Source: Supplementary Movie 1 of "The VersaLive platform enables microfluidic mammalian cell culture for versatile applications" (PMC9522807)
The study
The authors designed a silicone-on-glass chip with five small culture chambers, fed by hydrostatic pressure from pipette-filled reservoirs, and tried common cell culture and imaging protocols on it.

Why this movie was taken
It is the example of live imaging in a chip whose surface was coated before cell seeding, here with vitronectin. The cells are HK2, a human kidney proximal tubule epithelial line, left to adhere overnight. They were perfused at 37 °C for 30 min with serum-free medium containing 50 μg/mL Alexa Fluor 488-conjugated transferrin, to allow its uptake and the loading of recycling endosomes. The medium was then changed to one with 50 μg/mL unlabelled transferrin, to allow recycling of the labelled transferrin. Green is the fluorescent transferrin; no other marker is described. Single panel, 196 frames, Nikon Ti microscope with a spinning disk module and a 100× oil objective. Frame interval, total duration and scale are not given.

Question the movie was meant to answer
How do the transferrin-loaded endosomes look and behave over time, in shape, position and brightness, in cells cultured on the coated chip?

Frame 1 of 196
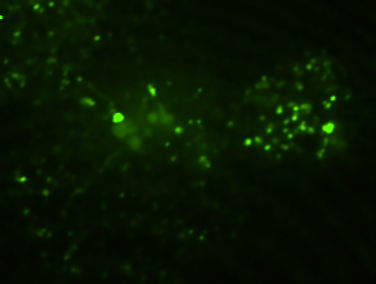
HK2 kidney tubule cells take up iron by binding iron-loaded transferrin to transferrin receptors at the plasma membrane and internalizing both through clathrin-coated pits. From other work, early endosomes acidify and transferrin gives up its iron but stays on the receptor. The pair then returns to the surface either quickly from sorting endosomes or more slowly through tubular recycling endosomes, often gathered near the nucleus, and iron-free transferrin detaches at neutral pH. The experiment loads this loop with Alexa 488-transferrin, then supplies unlabelled transferrin that competes for receptors, so labelled cargo that leaves should not be replaced.

The cells here are already loaded: transferrin sits in discrete puncta rather than outlining the plasma membrane, as expected after 30 min of uptake. One cell holds a dense cluster of endosomes, some touching or slightly elongated. Elsewhere the endosomes are sparser and dimmer, and a hazy patch among them is probably transferrin compartments above or below the focal plane. Faint, thin strands already run outward from beside this patch on two sides, and a short rod lies farther out in line with one of them, so transferrin is in tubules as well as vesicles. Two much larger, brighter bodies could be clustered endosomes, late compartments or aggregated transferrin stuck to the cell. Without a membrane marker, cell borders are uncertain, and one frame cannot show whether recycling has begun.

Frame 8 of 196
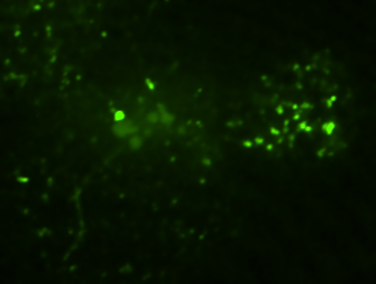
The sparser cell is filling a long, thin transferrin tubule. From other work, tubules of this kind carry internalized transferrin from the perinuclear region toward the cell cortex, and their formation needs the kinesin KIF13A (PMC9081326). A faint inner strand beside the hazy, perinuclear-looking patch and a short segment farther out were both present already. Mostly between frames 7 and 8, the bent stretch between them brightens along its whole length, so the tubule becomes nearly continuous. No tip is seen advancing across the gap, so cargo flooding a thin tubule that already spanned it, or the tubule settling into focus, fits better than growth outward along a microtubule. Fusion with the plasma membrane is not visible.

Nearby, an elongated endosome beside the large bright body disappears and another dims in place, through movement out of focus or cargo departure. In the dense cluster, endosomes mostly jostle locally: some draw together and an elongated one appears, without proving fusion. The cluster stays bright, so net transferrin loss is not yet evident. The hazy patch keeps the same rounded lobes, which suggests stable, larger compartments, perhaps lysosomes, more than the out-of-focus endosomes I proposed.

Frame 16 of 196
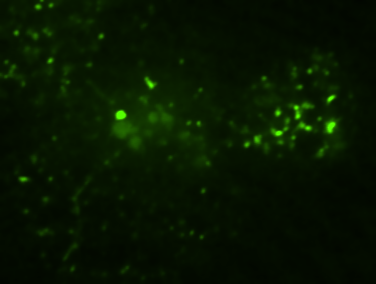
The long transferrin tubule in the sparser cell first completes and then starts to come apart. By about frame 12 it runs almost unbroken from beside the hazy patch to the cell's outer region, along the same bent path, which fits membrane held on a microtubule. Its middle then fades abruptly, leaving brighter inner and outer segments with only a faint trace between them. From other work, such tubules are cut into carriers by dynamin-family or EHD proteins, so this may be fission. Thinning, or a stretch leaving focus, could look the same, although nearby puncta stay sharp. The strand on the patch's other side, near the large bright body, was present faintly at the start, dims around frames 6–8 and is clearer at 13–16, so it too persists while its visible signal comes and goes.

In the dense cluster, one endosome stretches into a curved tubule reaching a neighbour, then shortens again, suggesting transient tubulation or contact. At the cluster's outer edge, two adjoining puncta become one elongated structure, perhaps by fusion or by alignment too close to resolve. The cluster remains bright, so clear net transferrin loss is still not evident.

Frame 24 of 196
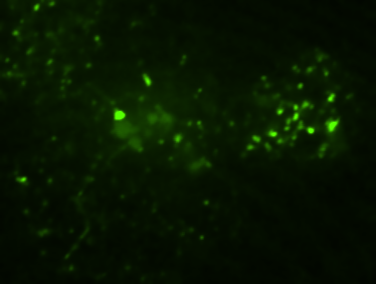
The long transferrin tubule in the sparser cell persists and bends rather than breaking up. The gap in its middle fills again by frame 17 on the same path, so my suggestion of fission at frame 16 was probably wrong; a stretch briefly leaving focus or thinning fits better. The middle then bows sideways, as membrane would if its microtubule buckled or motors dragged it. By frame 24 the inner part has dimmed while the outer part stays distinct, so cargo may be moving outward, though a focus change could do the same.

Beside the hazy patch, one compartment grows from faint to bright around frame 20 and stays bright, and another nearby sharpens late. They may be gaining cargo by fusion, or rising into focus.

In the dense cluster, one endosome sends a thin curved tubule toward a neighbour around frames 20–21, which then fades. Another, previously bridged to its neighbour, ends up separate, round and bright, consistent with separation after tubular contact. Net transferrin loss is still not evident.

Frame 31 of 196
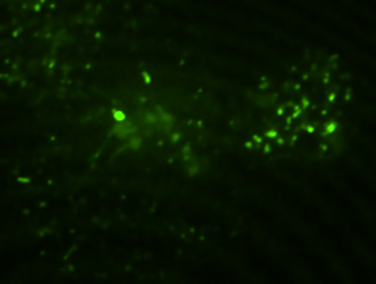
The long transferrin tubule in the sparser cell now loses its continuity, this time without refilling. Its middle fades, and between frames 26 and 27 the outer stretch shortens from its inner end to a short segment that stays near the tip through frame 31. Fission followed by retraction or cargo departure toward the tip would fit, but tilting out of focus could too, and no plasma membrane fusion is visible. Meanwhile, the inner strand beside the hazy patch becomes clearer, and by frames 30–31 a second runs outward from near the large bright body, so tubule formation, or movement into focus, continues there.

In the dense cluster, the round endosome that had looked separate extends a curved tail toward its neighbours from about frame 27, and a thin arch links two others late, suggesting renewed tubulation. The large peripheral endosome becomes more compact, perhaps as a tubule retracts. The cluster remains bright, so clear net transferrin loss is still not evident.

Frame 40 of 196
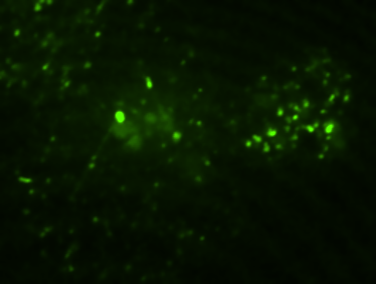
The sparser cell withdraws its inner transferrin strands and then shows one again, so tubules beside the hazy patch probably form and collapse repeatedly. Both strands fade between frames 31 and 33, and by 39–40 a straighter one runs outward past two puncta, faintly extending toward the surviving outer segment without clearly reaching it. Reuse of one microtubule track would explain this, with the puncta as carriers or swellings on it, but sharp puncta beside a filament drifting through focus could look alike.

The large bright body loses its small side projection after frame 35 and turns more upright, consistent with a neighbouring endosome detaching, merging or moving behind it. The compartment at the patch's far edge becomes rounder and brighter, whereas puncta beyond it disperse or leave focus, leaving a dimming haze.

In the dense cluster, the arch linking two endosomes disappears, supporting transient tubulation or contact. Several endosomes toward one edge dim, but the largest stay bright, so cluster-wide transferrin loss remains unproven.

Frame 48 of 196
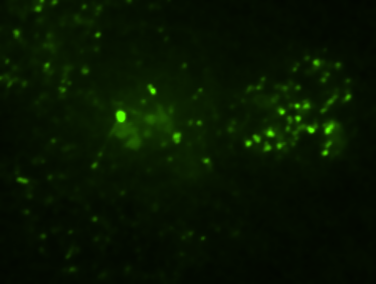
The sparser cell holds its inner transferrin strand in place this time, and the two puncta stay aligned with it, so they are probably attached carriers or swellings on one tubule or microtubule track rather than a chance overlap. The inner punctum shifts toward the large bright body by frame 48, widening the gap between the pair as a motor-driven carrier might. The strand's faint stretch beyond them is lost, through retraction or a change in focus.

The two-lobed endosome above the hazy patch moves toward it, looking round at frame 45 and two-lobed again by 47. Rotation explains this more simply than fusion and fission. The compartment at the patch's far edge brightens, then becomes smaller with a second lobe, perhaps dividing or meeting another endosome.

In the dense cluster, a thin curved tubule seems to extend from a bright endosome late, while peripheral endosomes brighten, one strongly at 47–48. Arrival, clustering or movement into focus could explain that gain, so local dimming alone still cannot establish recycling.

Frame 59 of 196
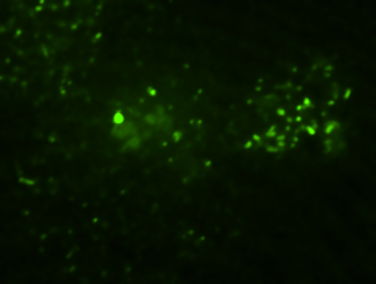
The dense cluster now keeps a transferrin tubule extended much longer than its earlier brief arches. The curved tubule from one bright endosome persists through frame 57, then by 59 its arch has broken into a few puncta while the endosome has a short arm on its other side. Fission into small recycling carriers would look like this, but so would retraction, beading, or part of the arch leaving focus.

Neighbouring endosomes also remodel. An elongated one at the outer side separates into two by about frame 53, and a bright one at the cluster's edge spreads into a dim, irregular patch by frame 50. The endosome below the large peripheral one dims by 59, while another in the middle brightens, so cargo may be redistributing; net loss remains unproven.

In the sparser cell, the inner strand and its two aligned puncta are lost by frames 50–52, consistent with a shared tubule or track, although a focus shift would remove them together too. A rod farther out lengthens, probably by tubulation.

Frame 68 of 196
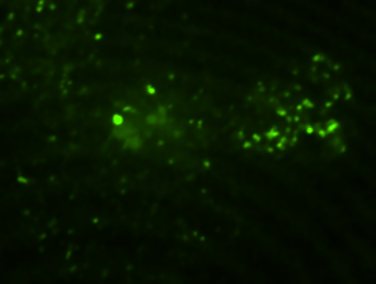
The dense cluster repositions one endosome and pulls another back to a compact shape. The dim, irregular endosome below the large peripheral one draws out around frames 62–65. It then moves steadily inward and by 68 sits, compact and brighter, between its large neighbour and the round bright endosome. Directed motion over several frames suggests motor transport, though rising into focus may add to the brightening. The round endosome retracts or sheds its short arm by about frame 65, so the remodelling seen at frame 59 ends without visible long-range carriers. At the cluster's inner edge, a small endosome appears beside a bright one and separates from it, through budding or arrival of another vesicle.

In the sparser cell, the peripheral rod shortens again, so its tubulation was reversible or it has tilted. A short curved tubule emerges beside the large bright body, while the compartment at the hazy patch's far edge fades abruptly after frame 65, more probably by leaving focus than by gradual recycling. Net transferrin loss remains unproven.

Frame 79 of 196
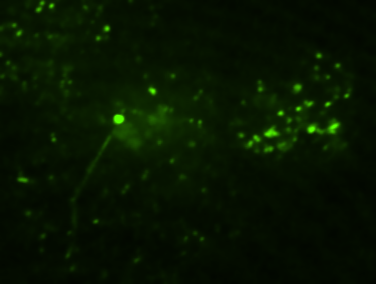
The sparser cell refills a long transferrin tubule, largely along a course it has used before. The small peripheral rod has stayed in place since the first tubule lost its middle, and at frame 72 a faint stretch leads inward from it. At 73–74 a second stretch brightens outward from beside the large bright body, and the two meet at a sharp bend close to the first tubule's bend. The inner part lies on the strand seen at frames 39–48 and the outer part ends at the same rod, so the membrane is probably held on a lasting microtubule track. Kinesin pulling fits the outward filling of the inner stretch. Because the outer stretch showed first, though, cargo entering a thin tubule that was already there, or a rise into focus, is as likely. By 79 the outer part is dimming. Whether the bright body feeds the tubule or merely lies next to it is unclear.

In the dense cluster, the endosome that moved inward now links its two neighbours: by frames 72–73 all three form a chain. Its middle then thins while the round endosome enlarges, as if membrane and cargo were passing through a tubular contact, though fusion is unresolved. A lower endosome spreads into a dim patch, while a dim elongated one above becomes round and bright by 79, through compaction or rising into focus. Cluster-wide transferrin loss is still unproven.

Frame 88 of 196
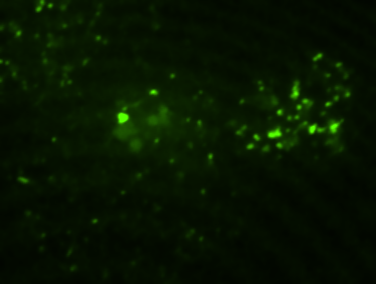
The sparser cell takes back its second long transferrin tubule toward the large bright body. The outer stretch fades first, by frame 81. The visible end then moves inward while the innermost part briefly brightens at 83, leaving only a stub at 85 and nothing clear by 88; the small peripheral rod stays behind. This progressive inward loss suggests that membrane is reeled in after motor pulling or microtubule support failed, and favours attachment at or near the bright body. As the stub goes, the body becomes angular and by 88 has begun to shift away from the tubule's side, as if released from its pull, although a motor pulling the other way would look the same. Tilting of the tubule out of focus remains possible, as the hazy patch's lobes sharpen meanwhile. A punctum appears at frame 82 between this cell's hazy patch and the dense cluster, then brightens, through arrival or rising into focus.

In the dense cluster, the endosome that compacted by 79 elongates from frame 82 into an upright, two-part structure, probably tubulating. The large peripheral endosome extends a thin outward spike, and the round one extends an inward tail. The chain's middle endosome persists, giving no sign that it emptied into its neighbours as I suggested. The largest endosomes stay bright, so net recycling remains unproven.

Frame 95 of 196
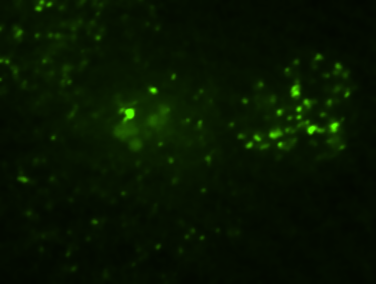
The sparser cell moves and reshapes its large bright body, which behaves like a pliable compartment on the cytoskeleton. The body keeps up a steady run, already under way at frame 88, and by 95 has gone about one of its own diameters away from the hazy lobes. A thin strand lies just ahead of it from the start, running toward the two-lobed endosome beyond, so a cytoskeletal track or tethered membrane may guide it. By frame 93 the body carries one arm toward its outer upper side and another back toward the lobes, and both persist at 95. The lobes barely move, so this is not whole-cell drift. Motors pulling out tubules, or tethers left behind as it moves, would fit the arms; small endosomes uncovered by its shift could look similar. The movement makes transferrin stuck to the cell, as suggested at frame 1, less likely, though an internalized aggregate remains possible.

In the dense cluster, the upright two-part endosome loses most of its upper part by frame 95, leaving a compact base, so the extension probably retracted or detached. The large elongated endosome near the lower edge shrinks and dims from about frame 93. Cargo departure would fit, but so would tilting out of focus, and its bright neighbours persist, so net recycling remains unproven.

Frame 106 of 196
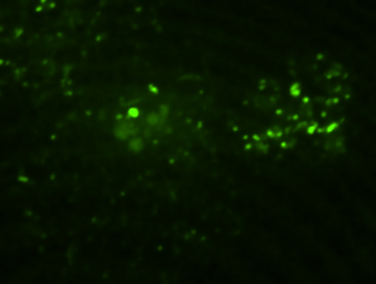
The sparser cell brings its large bright body to rest and separates it from the membrane around it. The body runs on for about half its own width and stops by frame 102, close under the curved strand that had lain ahead of it. The arm toward the hazy lobes persists through frame 102, then is gone by 104, leaving the body nearly round. A small endosome and the strand remain just beside it, so part of the earlier "arms" was probably neighbouring membrane rather than tubules drawn from the body.

A small endosome that had been still until frame 97 travels to the two-lobed endosome above the patch, stretching into a short rod as it arrives at 101. By 104 it is no longer separate, and its neighbour is no brighter, so docking, passage out of focus and fusion are all possible. A faint streak then shows farther toward the dense cluster and by 106 is a longer, gently curved filament, probably a tubular carrier of unknown origin. Toward the cluster, one punctum stretches, thins to a streak and nearly disappears by 104, by transport, surface delivery or focus loss.

In the dense cluster, the large peripheral endosome draws out into a rod by 106, and some upper endosomes dim or spread. The brightest persist, so net recycling remains unproven.

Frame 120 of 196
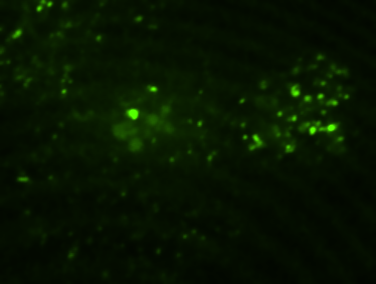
The dense cluster remodels in both directions, with some endosomes compacting while others join or fade. The large peripheral endosome, a rod at frame 106, draws back into a rounder body by 115–120, so that extension was reversible and did not visibly release a carrier. At the cluster's lower inner edge, two separate endosomes become bridged into one angular structure by 118–120, through fusion, tubular contact or close docking. The bright pair beside them dims from frame 111, spreads into an upright patch by 113–115 and is almost gone by 120. Cargo departure in small carriers would fit, but so would sinking out of focus. The large upper endosome, already notched at 106, shifts between two stacked lobes and, from about 115, a clean C, perhaps a curved tubule or transferrin on the rim of a vacuole.

In the sparser cell, the curved filament is gone by frame 108, so its destination is unknown. Between the cells, an elongated carrier shows from frame 108 just where the earlier punctum had thinned to a streak, and lingers there. It is probably the same endosome returning to focus, or tubulating and compacting in place, which argues against surface delivery at 104. Net recycling remains unproven.

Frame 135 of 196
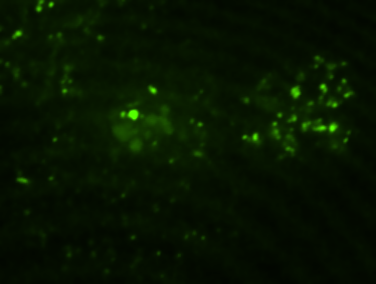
The dense cluster extends a transferrin tubule at its outer edge and then appears to sever it. By frame 125 an elongated endosome runs outward as a thin tubule; by 127 a gap opens near its base, and the outer piece survives as a short rod through 135. Because both pieces stay sharp, this is one of the better candidates for fission into a recycling carrier, although the thin neck could merely have become too faint to see.

The round endosome stays bridged to the large peripheral one until about 130. It then stretches into a rod along the bridge and ends separated from it, so the link was probably tubular contact. The angular structure at the lower inner edge splits into distinct puncta by 123–125, favouring docking over fusion, before condensing into one compact endosome by 135. The C-shaped endosome also closes up.

In the sparser cell, a small endosome emerges beside the large bright body from 127 and separates, by budding or arrival. Net recycling remains unproven.

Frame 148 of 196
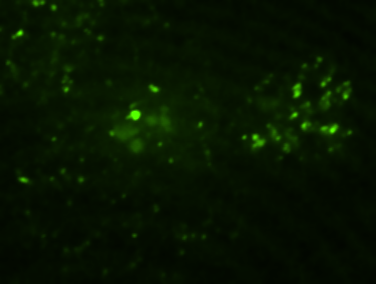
The sparser cell transports the small endosome that had separated from its large bright body. From frame 135 it moves stepwise away around the margin of the nearest hazy lobe, dimming on the way, and by about 141 it stops at the lobe's far edge, where it is brighter again by 148. This directed run and stop suggest a motor-driven vesicle docking or stalling, without showing fusion with the lobe. A second punctum appears above the lobe around 139 and fades by 148, through departure or loss of focus.

In the dense cluster, the rod that had pulled away shortens and rejoins the large peripheral endosome by 144, so their separation was temporary, as in repeated docking. The upper endosome stretches into an upright two-part body by 141 and stays so. At the lower inner edge, the condensed endosome opens into several lobes by 148, so condensation at 135 was probably clustering rather than completed fusion. Bright endosomes persist; net recycling remains unproven.

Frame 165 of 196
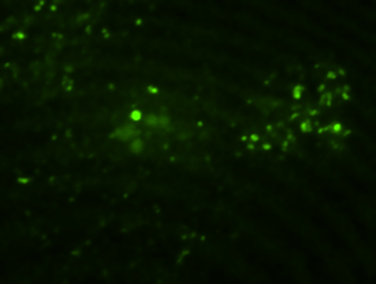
The dense cluster separates and tubulates several endosomes. At its lower inner edge, the lobed structure pulls apart, partly closes up around frames 157–159, and ends as distinct puncta by 162–165. This strengthens the reading of repeated docking without fusion. A compact endosome in the middle stretches into a thin, curved tubule by 157, then shortens and dims; cargo leaving in small carriers would fit, as would loss of focus. On the inner upper side, two puncta brighten, form an arch at 154, separate again and largely fade by 162. The round endosome opens into a dim-centred cup, perhaps a curved tubule or vacuole rim, while the rod docked to the large peripheral endosome thins into a tail.

In the sparser cell, the vesicle stalled at the lobe's edge stays through 154, then fades, through departure, merging or defocus. The large bright body loses its remaining side projection and becomes round. The brightest endosomes persist, so net recycling remains unproven.

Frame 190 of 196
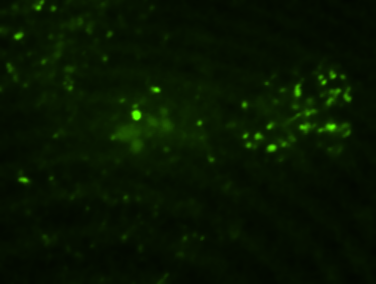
Below the sparser cell, in the periphery of an unidentified cell, an endosome draws out a transferrin tubule that then breaks free and travels as a unit. A single punctum sits still until about frame 163; by 165 it has extended a short bent rod, which straightens and lengthens through 168 while its bright rear end stays put. The rear then follows the tubule's own line, quickly until about 174, more slowly afterward, and stops around 186 with only a tip in view. A faint punctum is left where it began from 172. Motors extending a tubule along a microtubule until it detached would explain this sequence, with probable fission from the residual endosome, although that punctum could be a separate vesicle uncovered. The carrier's destination and any surface delivery are outside the view.

In the dense cluster, a middle endosome extends a thin, nearly straight tubule inward, clearest from 182 to 190, after two separate puncta there become linked. At the lower inner edge, one endosome enlarges and brightens by 177 and stays so, and a small one beside it stretches at 186 and is two puncta by 187–189, through fission or the rise of a second vesicle into focus. The cup-shaped endosome resolves into side-by-side bars at 169–177 before flattening, so adjacent tubules now seem likelier than the vacuole rim I suggested. The cluster remains bright; net recycling remains unproven.

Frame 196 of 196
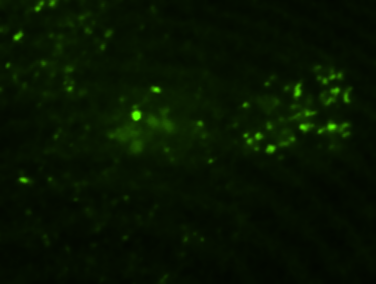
The dense cluster ends the movie still loaded and remodelling locally. At its lower inner edge, the two small puncta that had already parted by frame 189 touch again at 190–192, look like one elongated structure, then separate by 194. This return to contact favours docking and release over fission. The small endosome above them dims from about 194, through cargo departure or sinking out of focus, while two puncta nearby line up into one elongated structure by 196. The middle tubule keeps its position, its inner end fainter.

Below the sparser cell, the travelling carrier's visible tip holds its position and brightness, so its run has stopped at least for now. The large bright body and hazy lobes stay put.

Overall, the loaded endosomes are mobile and repeatedly extend tubules, dock and separate, so trafficking remains active on the coated chip. The dense cluster's signal has fallen by about 23% since the opening frames, little more than the 16–18% lost by the large bright body and lobes, so bleaching could explain most of it. The sparser cell's periphery has lost 35–40% and holds fewer puncta. That excess fits recycling, but drift in focus could add to it, no surface delivery is visible and the time scale is unknown, so net transferrin recycling remains unproven.

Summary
HK2 cells internalize transferrin with its receptor, and endosomes then return both to the surface through vesicles and tubules. Unlabelled transferrin in the chase should limit reuptake of labelled cargo. Transferrin fills endosomes from frame 1: a dense cluster in one cell, and scattered puncta, faint tubules, hazy lobes and a large bright body in a sparser one. Other puncta lie in unidentified neighbouring cells.

In the sparser cell, the gap between an inner strand and an outer rod fills at frames 7–8, making a long tubule that bends and loses continuity by 27, while the rod persists. An inner strand returns at 38–48. Another long tubule fills to the same rod by 74 and is drawn inward by 88. Its bright body then runs off the lobes between 87 and 102, and a small endosome travels around a lobe at 135–141. Below, an endosome extends a tubule at 163–168 that breaks free, runs and stops by about 186.

The dense cluster remodels throughout: endosomes stretch, compact, dock and separate, with likely fission at 125–127. Microtubule motors probably drive these movements, but neither they nor microtubules are labelled.

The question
The movie answers this partly. Shape and position are clear: endosomes range from round puncta to rods, arches and long tubules (frames 12, 79, 157, 196), and move by local jostling or directed runs (62–68, 98–101, 135–141, 169–186). The dense cluster keeps its number of puncta, and clearly elongated structures rise from about 20% to 30% between the first and last 14 frames.

Brightness falls unevenly. The dense cluster loses about 23% above background, the lobes and bright body 16–18%, and the sparser cell's periphery 35–40%. If the lobes report bleaching, the cluster's loss is mostly bleaching, whereas the periphery loses about a quarter to a half of its puncta even after correction. Recycling would explain that excess, but so could focus change or movement. No surface delivery is visible, and without a time scale, rates cannot be given. Trafficking is active on the coated chip; an effect of vitronectin cannot be judged without an uncoated comparison.

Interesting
First, tubules in the sparser cell reuse a course. The strand at 39–48 and the tubule at 74–84 share an inner line, and the tubules at 8–13 and 74–78 share the outer rod and similar bends. Stretches brighten with no tip crossing the whole route, so cargo may fill a lasting tubule on a stable microtubule. I am confident of the shared course, less of its cause. Imaging microtubules and a membrane marker, then depolymerizing with nocodazole, would test this.

Second, the large bright body starts moving away just as the tubule beside it is lost (84–88), travels about one and a half of its own diameters and stops, while the lobes stay put. Release from a pulling tubule is a guess. The body could be a retained transferrin compartment or internalized aggregate, and the lobes lysosomes or autofluorescent material. Unloaded cells, together with Rab11, EEA1 and LAMP1 markers, would distinguish these.

Third, dense-cluster endosomes repeatedly join and separate (118–125, 130–144, 148–165, 187–194). This may be docking or brief tubular contact without full fusion; I am fairly confident of the separations, but not of the mechanism. Loading two transferrin colours sequentially, or photoactivating cargo in one endosome, would show whether contents mix; z-stacks would exclude overlap.

